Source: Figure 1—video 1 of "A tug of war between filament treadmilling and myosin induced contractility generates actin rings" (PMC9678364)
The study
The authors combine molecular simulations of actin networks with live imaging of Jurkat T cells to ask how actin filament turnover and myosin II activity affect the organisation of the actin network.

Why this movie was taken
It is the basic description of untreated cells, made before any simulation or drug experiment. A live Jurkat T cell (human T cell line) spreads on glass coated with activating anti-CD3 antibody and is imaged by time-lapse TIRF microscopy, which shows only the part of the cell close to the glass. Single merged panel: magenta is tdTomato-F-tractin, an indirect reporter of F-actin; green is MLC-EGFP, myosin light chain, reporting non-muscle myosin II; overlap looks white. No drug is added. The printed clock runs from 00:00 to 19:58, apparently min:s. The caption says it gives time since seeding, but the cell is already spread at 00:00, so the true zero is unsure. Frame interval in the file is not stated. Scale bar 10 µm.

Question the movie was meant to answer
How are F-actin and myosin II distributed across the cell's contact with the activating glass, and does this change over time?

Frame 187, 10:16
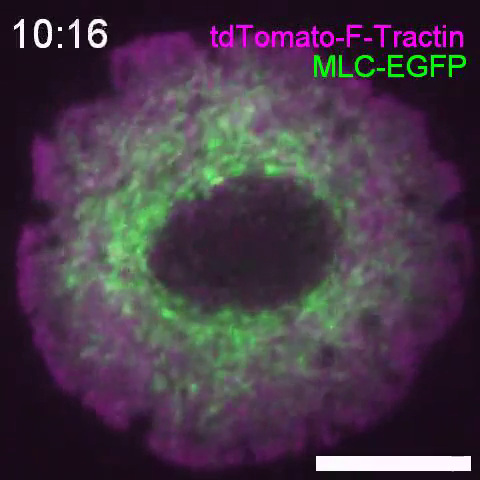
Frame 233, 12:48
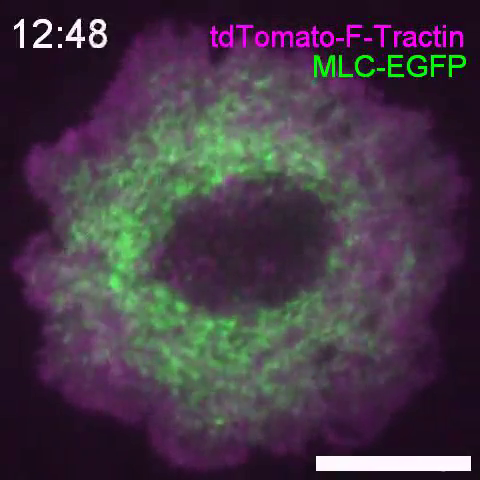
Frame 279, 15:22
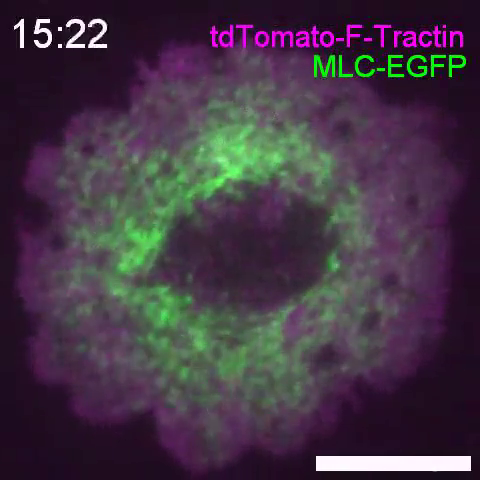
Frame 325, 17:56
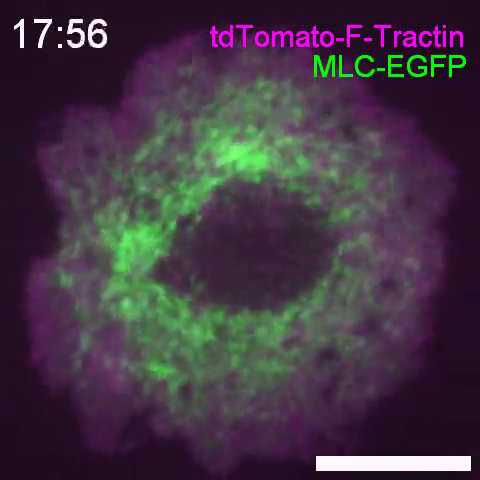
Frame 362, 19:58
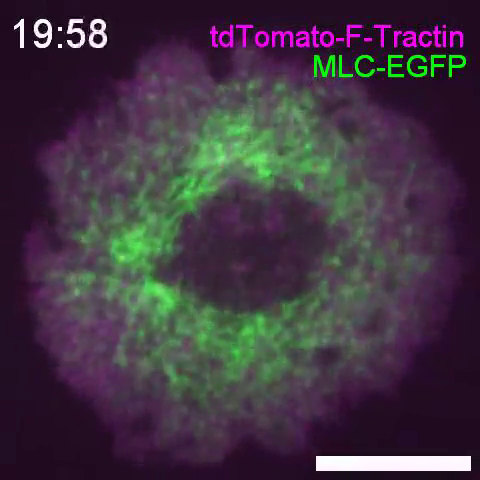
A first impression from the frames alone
The ring opens into two limbs at a myosin-poor seam, yet the centre does not gape. Seen: from about 13:06 to 14:12 a thin MLC-poor line runs from the centre's left tip toward the edge wedge. F-tractin stays continuous across it (earlier measurement). A notch between a dense upper limb and a lower limb is visible again from about 16:32 to 19:22, and the centre keeps a pointed left tip. The centre narrows over this period instead of opening. Known: cutting a continuous contractile cable usually makes its ends recoil. Inference: the ring may not be one tensioned hoop. Each sector could be balanced locally by inflow, adhesion and disassembly, so a myosin gap costs little. The seam could instead be a fold or a line of lifted membrane.

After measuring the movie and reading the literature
A shallow, uneven seam in a T-cell ring
In the one T cell filmed with labelled myosin, a narrow line about 30% poorer in myosin and somewhat poorer in actin signal develops at the left end of the ring while the large regions on either side keep flowing inward, but the line is not a full break, so it does not show that a contractile ring was cut without springing open.

What cannot be tested comes first. This is one cell and one seam, in a compressed merged movie. There is no membrane or interference channel for this cell, no ablation, and no other cell with labelled myosin. The cause is untested.

What is seen. A narrow line from the left edge cleft to the pointed tip of the empty centre becomes poorer in MLC than its two sides. Averaged along its length the ratio falls from 1.04 to 0.86, 0.78 and then 0.68-0.71 until the last frame. At 238-262 it is the deepest line at any of 180 angles. It is not unique afterwards: lines elsewhere are as deep, over the whole of 238-362 a line at another angle is lower, and parts of the seam weaken at times, the inner part to 0.89 near frame 340. The left sector stays myosin-rich, 1.2-1.3 times the ring mean; the poor sector is the right.

Where the first reading fails. F-tractin is not quite continuous: it drops to about 0.86 of flank in the same windows and to about 0.75 of its surroundings at the outer end, which resembles at least five other fixed spots where both reporters dip. This suggests slightly lifted membrane, a fold or thin network. Against that, MLC falls more than F-tractin, the inner parts co-vary weakly (r 0.33), and the extra F-tractin loss is within scatter. Myosin dips without actin dips also exist in this ring, so plain patchiness remains a serious rival.

Mechanics. The large regions above and below converge in 7 of 7 windows, at about 1-4 nm/s each, before and after the seam appears. Close to the line the result is less tidy: while it emerges (201-237) the two sides separate very slightly at 3 of 3 positions, by 0.1-1.8 nm/s, then close later. These values have no error bars and amount to at most about 0.2 µm. Large-scale convergence is expected from any inward flow (inference). Because most MLC and actin signal remains, and the change takes minutes in a network that turns over, absence of gaping says nothing decisive about tension. The centre shrinks mostly before frame 238.

Elsewhere. No seam was identified by eye in 2 of 2 F-tractin DMSO cells. The paper's only figure of this experiment, Figure 1, does not profile the seam, and the passages read do not mention it. Simulated rings with patchy myosin stay closed. Nearest published work is local anchoring of a cut cytokinetic band; other work shows tension matters in T-cell synapses.

Verdict: a real but shallow and uneven feature of one cell. The tension inference is not supported.

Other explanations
1. Myosin patchiness/chance texture that happens to align, about 20%. For: comparable lines at other angles, seam not lowest over 238-362 as a whole, parts fluctuate. Against: deepest at 238-262, line average steady to the end, F-tractin dips as well.
2. Depleted wake behind the edge cleft, carried by flow, about 17%. For: runs from cleft to tip, flow mainly parallel to it. Against: no clear spread from outside to inside; mid and inner parts already fluctuate around 0.75-0.85 when the outer part falls (about frame 211).
3. First reader's idea, a break in a ring that is not one tensioned hoop, about 10% that this seam is evidence for it. For: large limb patches converge in 7 of 7 windows. Against: not a break (about 70% MLC and 87% F-tractin remain), it forms over minutes, and close to the line there is slight opening at 3 of 3 positions during emergence (at most about 0.2 µm over 120 s, my arithmetic). That small opening touches the reader's own refutation criterion but is too small and without error bars to refute it. Turnover could relax recoil either way.
4. Codec or drift artefact, about 3%. For: blocky red/blue channel. Against: strong in green, oblique, no duplicate frames or jumps.

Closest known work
Nearest opened: PMC12916326: zebrafish cytokinetic band; laser cut recoils 7.8 µm in 10 s then stops, and the cut band still ingresses because it is anchored along its length. Same principle of local anchoring; differs in system and is a true severing test. What would be left as new here is only a spontaneous partial myosin seam in one T-cell contact.
PMC9678364 (source; opened): patchy-myosin simulated rings and centripetal flow; no seam test.
PMC7049817 (opened in passages): in-plane WASP/myosin tension maintains T-cell synapse symmetry, and the synapse breaks when tension decays; speaks for tension mattering. Whole-contact symmetry, not a radial seam.
PMC9142150 (opened in passages): B-cell ring is a network of many formin-made concentric arcs organised by myosin 2A; no seam described in the passages read.
PMC2912367 (opened in passages): Jurkat flow is locally slowed at confined TCR clusters; no myosin seam.
PMC5560663 (abstract only): contractile arcs in mouse T cells.

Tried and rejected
Wedge-path minimum cost: seam lowest at 236-262 (0.64, next 0.65) and 262-298, not at 298-345 (20° at 0.55 is lower); 22 of 26 blocks had some sector at or below 0.64, so too permissive. Void segmentation with opening blunts the pointed tip, so tip positions were not used. The other-cell line test captures clefts and spots, so its minima are not counted as repeats. Early-frame values of the fixed spots may include passing clefts and are not relied on. Inward spread of the seam from the cleft: tested, not supported. My earlier statements that the line never weakens and that flow points to it on both sides before and during are narrowed: parts of it weaken, and close-in flow slightly opens during emergence. Duplicates and jumps checked: none. Magenta background rises with time, so it was subtracted in seam and spot contrasts.

